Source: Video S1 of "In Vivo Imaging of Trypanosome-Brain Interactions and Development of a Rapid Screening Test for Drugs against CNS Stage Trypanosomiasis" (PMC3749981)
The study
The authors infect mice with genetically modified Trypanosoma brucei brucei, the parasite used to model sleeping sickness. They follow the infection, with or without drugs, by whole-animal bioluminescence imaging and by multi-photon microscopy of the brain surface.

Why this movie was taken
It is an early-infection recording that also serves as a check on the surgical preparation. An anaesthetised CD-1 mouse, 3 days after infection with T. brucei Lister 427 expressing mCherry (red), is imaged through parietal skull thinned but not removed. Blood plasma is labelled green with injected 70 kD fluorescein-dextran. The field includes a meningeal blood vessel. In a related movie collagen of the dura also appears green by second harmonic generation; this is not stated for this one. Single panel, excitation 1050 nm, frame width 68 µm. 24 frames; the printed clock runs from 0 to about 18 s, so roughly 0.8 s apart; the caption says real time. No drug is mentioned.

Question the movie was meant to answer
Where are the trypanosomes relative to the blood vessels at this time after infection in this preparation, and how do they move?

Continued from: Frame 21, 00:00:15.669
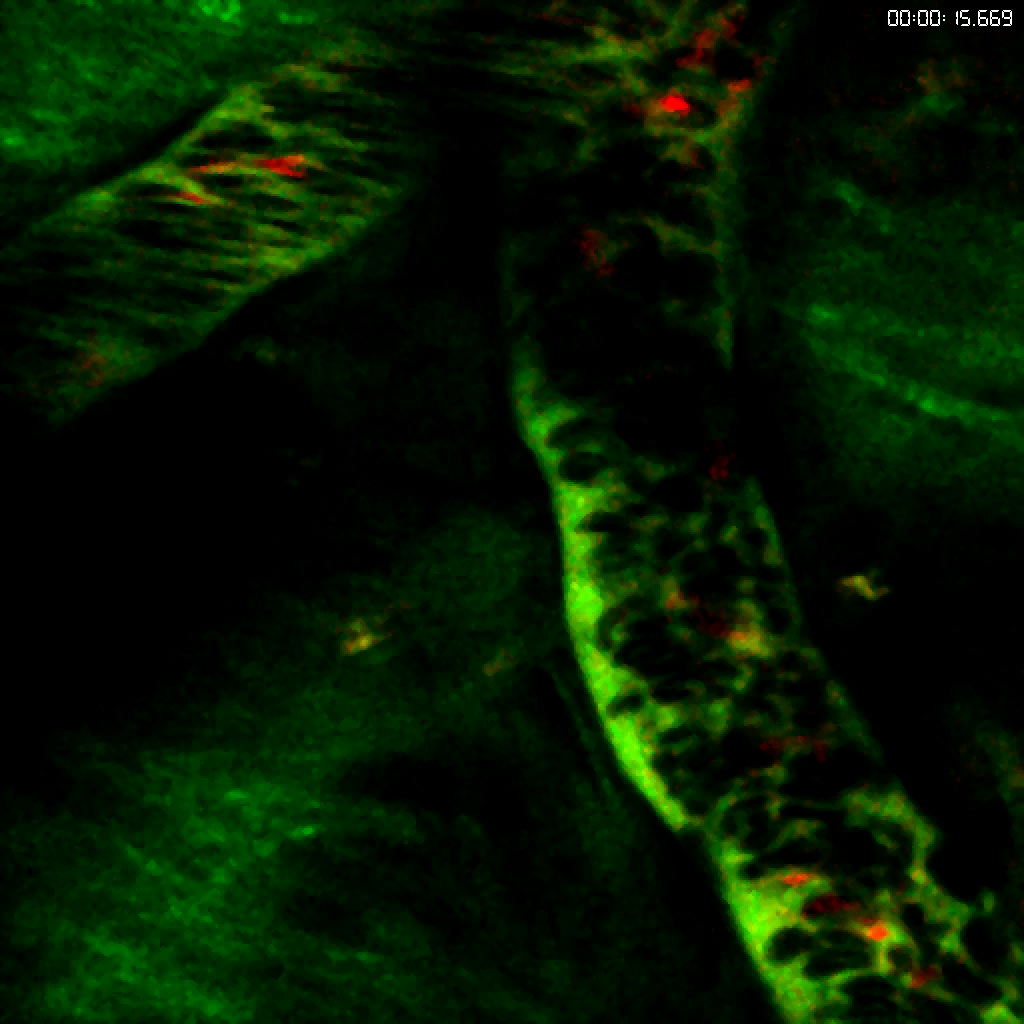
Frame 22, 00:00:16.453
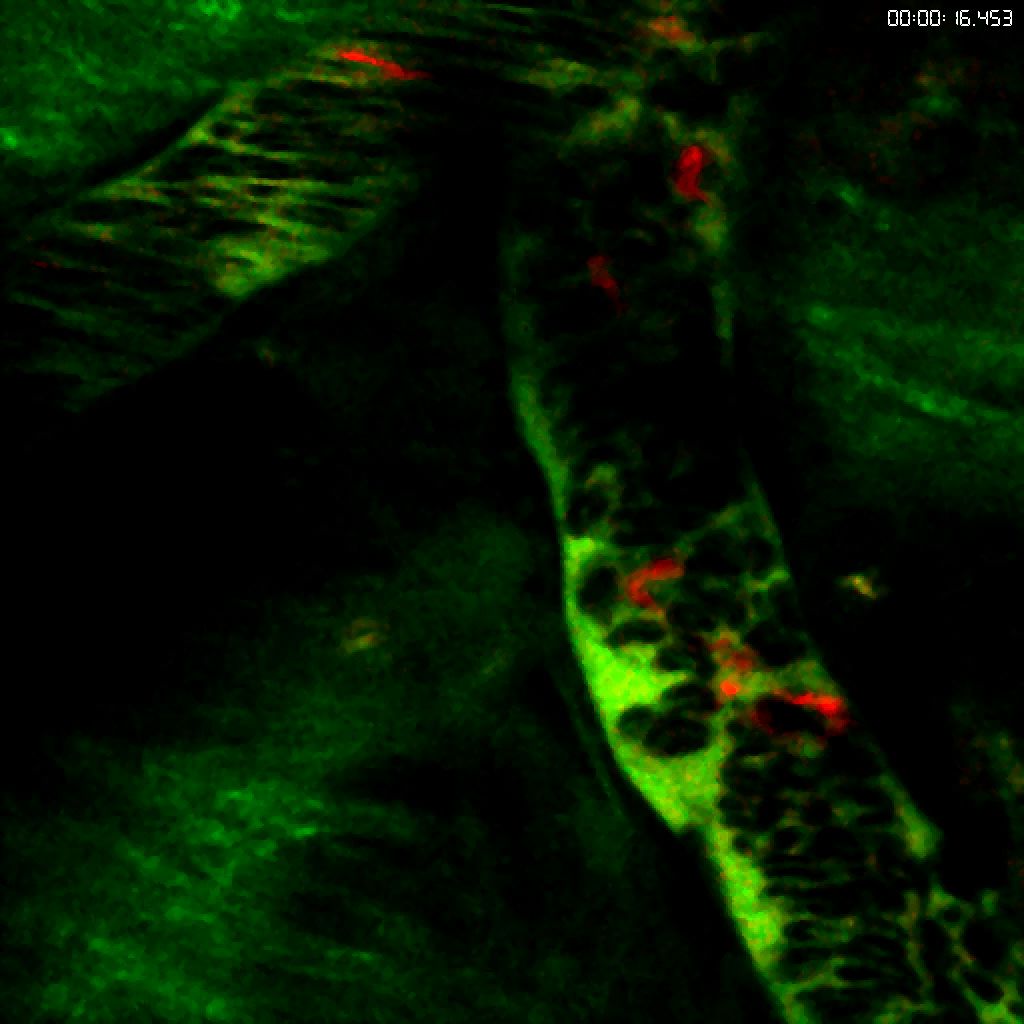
The broken chain of trypanosomes from the lower end has been carried 20 to 25 µm toward the junction, arriving with a plasma-rich stretch of blood that makes the bodies easier to see. One sharply bent parasite, about 5 µm long in focus, sits beside red cells near the plasma layer. Toward the opposite wall, mCherry follows much of the outline of a dark cell, as it did in the ring seen earlier. One flexible body curving around the cell, or two beside it, would explain this; close packing is enough, without adhesion. The chain already lay against dark cells before, so the same contact may have travelled with the blood, but the cell cannot be identified with certainty.

Red cells here are large and separately outlined, and plasma reaches well into the lumen, yet just behind them small, stacked cells have entered. Loose packing probably reveals parasite shapes rather than attracting parasites.

The dim body below the junction and the brighter one nearer it probably came from the main vessel, about 22 µm back. The branch carries a new streak. Outside, the spots hold still, with no convincing parasite or leakage.

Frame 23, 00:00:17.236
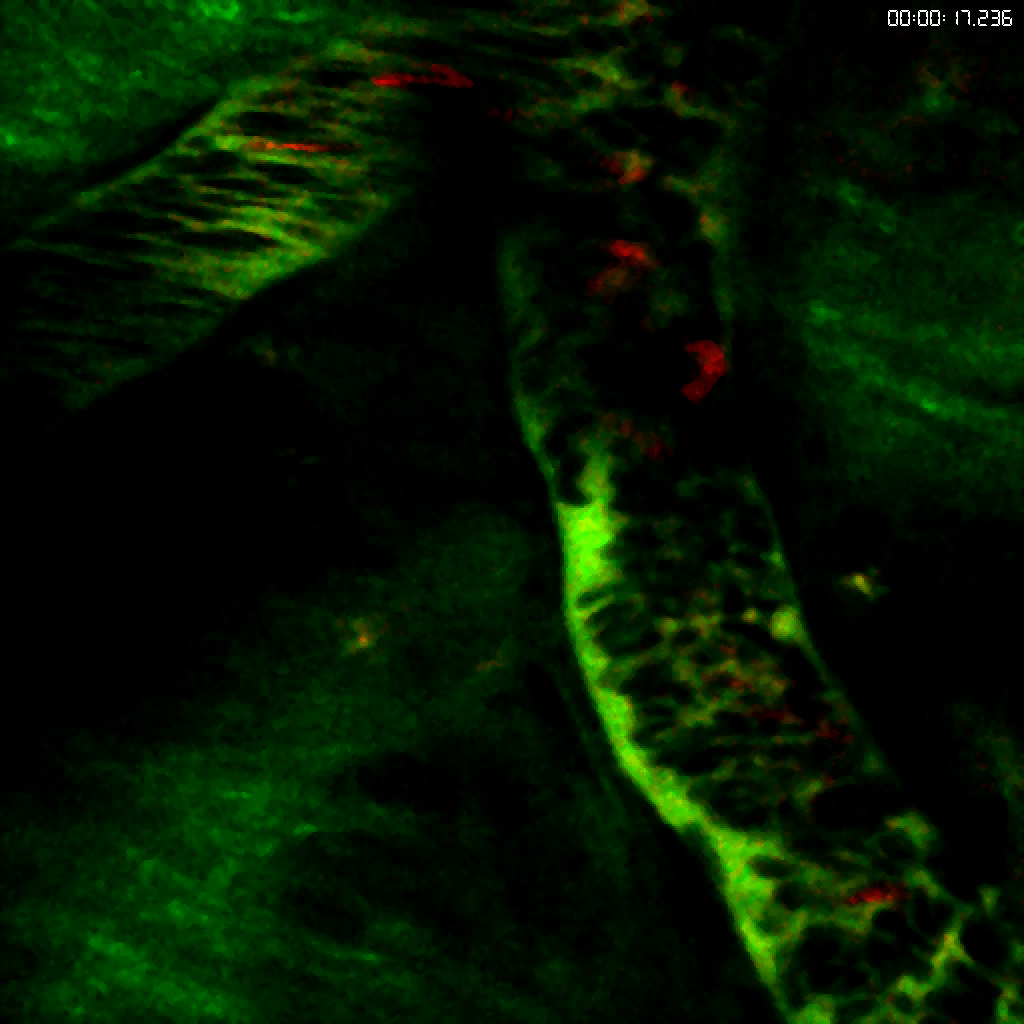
Blood has moved the plasma-rich stretch toward the junction, and the trypanosomes seen in it have moved with it. Below the junction, a curved parasite, about 4 µm in focus, lies beside the wall opposite the plasma layer, about 25 µm from the one that had outlined a dark cell on that side, and is probably the same. Cells there are too dim to show whether it still curves around that cell. Two more signals nearer the junction fit the bent parasite and its neighbour.

The tightly packed, partly stacked red cells that were further from the junction now fill the upper main vessel, so red cells and parasites advance together. Only faint mCherry threads remain in the plasma mesh there, probably bodies grazing the optical plane. A fresh stretch of large, loosely spaced cells has entered at the lower end, with a short parasite among them.

Plasma now runs unbroken past the wall step, confirming that passing cells open and close that gap. Two branch streaks show continuing transit. Plasma stays confined, with no convincing extravascular parasite.

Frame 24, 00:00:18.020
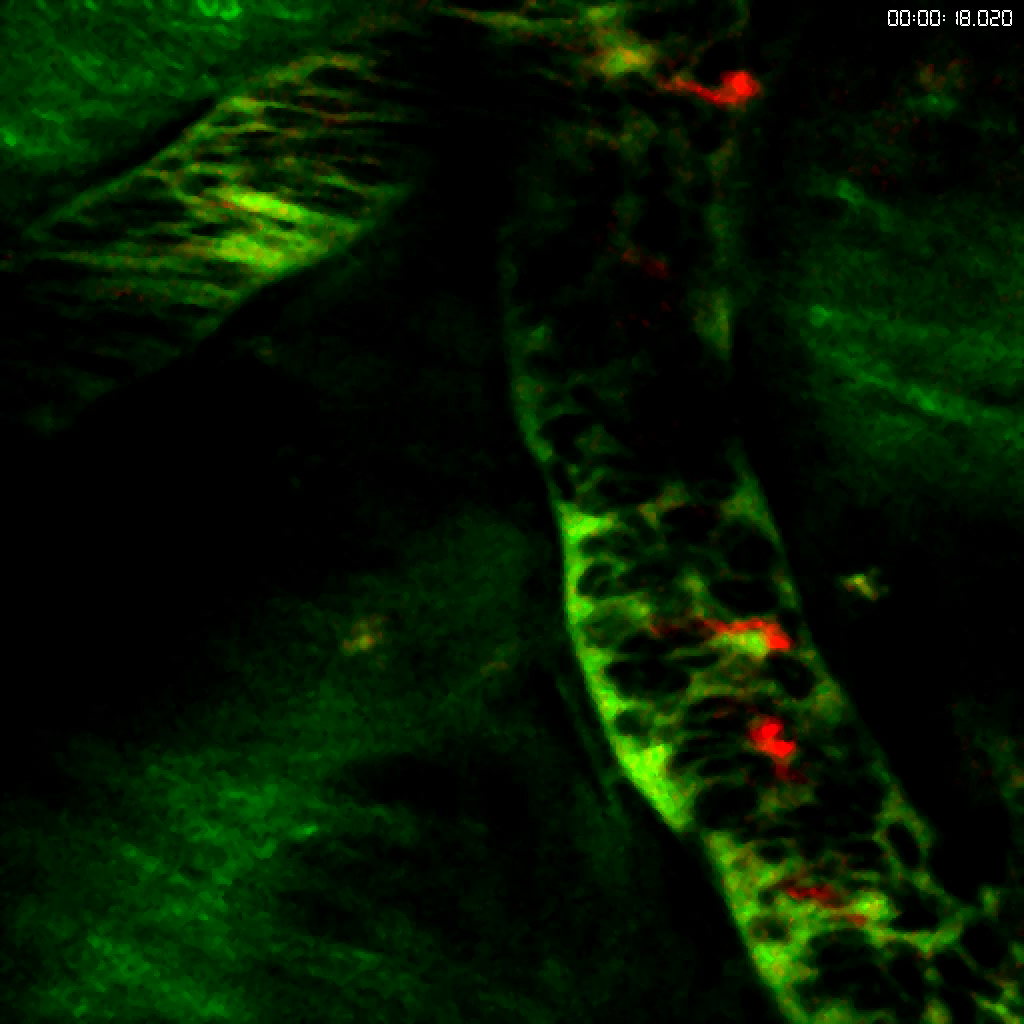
Another group of trypanosomes has entered the main vessel and is moving toward the junction. One parasite, about 9 µm of it in focus, stretches across the lumen between red cells toward the wall opposite the plasma layer. It lies about 20 µm from the short parasite seen among loosely spaced cells before, and is probably the same, now with more of its body in the optical plane. A compact, probably folded body has entered behind it, with dimmer pieces further back.

The curved parasite beside the opposite wall has moved on, so it was not firmly attached. The bright body at the junction lies on the same side of the vessel, about as far along as the blood should have carried it, so it may be that parasite. It reaches the vessel edge, but the wall is poorly outlined there, so this is not evidence of exit. The branch has no bright parasite streak, and plasma at the wall step has parted again.

Over 18 s, every convincing parasite was intravascular, with no visible leakage. Parasites and red cells advanced together toward the junction by about 23 µm per 0.78 s, so transport dominates; flagellar swimming cannot be separated from it.

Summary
Blood carries *T. brucei* along a meningeal vessel toward a junction three days into infection. Red cells and parasites advance together by about 23 µm between frames, roughly 30 µm/s (about 20 to 45 µm/s, depending on scan order), so many can probably be matched across two frames. A cluster filled the main vessel at 3.13 s and had largely passed by 4.70 s. A second, longer run began by 5.48 s and lasted, with a dip at 9.40 s, until about 12 s, and more followed until the end. The extracellular parasites occupy dextran-filled gaps between red cells and outlined one at 10.19 s and another at 16.45 s. These moved on into a dim stretch, so how long each contact lasted is unknown.

Stacked and loose stretches of red cells pass with the blood. A cell-poor plasma layer persisted along one wall, though passing cells dented and parted it. Parasites in the branch appeared as streaks drawn out by scanning, which implies much faster flow. Dextran outside stayed steady and the extravascular spots stayed fixed.

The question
Location is answered clearly within limits: over 18 s, every convincing parasite lay inside a vessel. The frames at 0, 10.19, 13.32 and 18.02 s show this best; the body at the junction edge at 18.02 s is ambiguous because the wall is poorly outlined. One plane in a 68 µm field cannot exclude parasites elsewhere. Continued flow without leakage supports an undisturbed preparation, without a control. In other work through thinned skull, early entry into brain tissue was not confirmed except where the skull was accidentally penetrated, although plasma and one trypanosome did escape at one vessel in a CD-1 mouse with the same strain at day 3 [PMC4400075]. A craniotomy study reported parasites in brain tissue within hours [PMC3432051].

Movement is mainly transport: the average displacement of parasites matches that of red cells within about 1 µm per frame. Swimming is not excluded. Typical swimming measured elsewhere is about 5 µm/s [PMC3499580], and 0.78 s sampling cannot resolve the flagellar beat or small moves between cells.

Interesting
The main vessel and branch may join as a venous confluence. The branch streaks slant across its own axis, as raster scanning would produce at several hundred µm/s. Their slant and that of red cells in the main vessel fit flow into the junction from both sides if scanning ran from the junction end downward; the scan order is not stated. Confidence is moderate for the speed difference, low for the confluence. Line scans along both vessels would settle it.

The plasma layer stays on one side. Since flow runs toward the junction, the junction lies after the main vessel and is an unlikely source; curvature or branching beyond the far end may push cells aside. The asymmetry is clear, its cause uncertain. Volume imaging further upstream would test it.

Parasites seen repeatedly toward the opposite wall are mostly successive arrivals, because blood moves on between frames. Apparent bouts are not distinguishable from chance in 24 frames. Longer, faster recordings could test both, with immotile parasites or beads to reveal any contribution of swimming.

At the lower end, a dark, dye-excluding body about 3 by 4.5 µm stays beside the wall throughout while red cells pass. It could be an arrested leukocyte or a wall fold; a leukocyte label would tell.

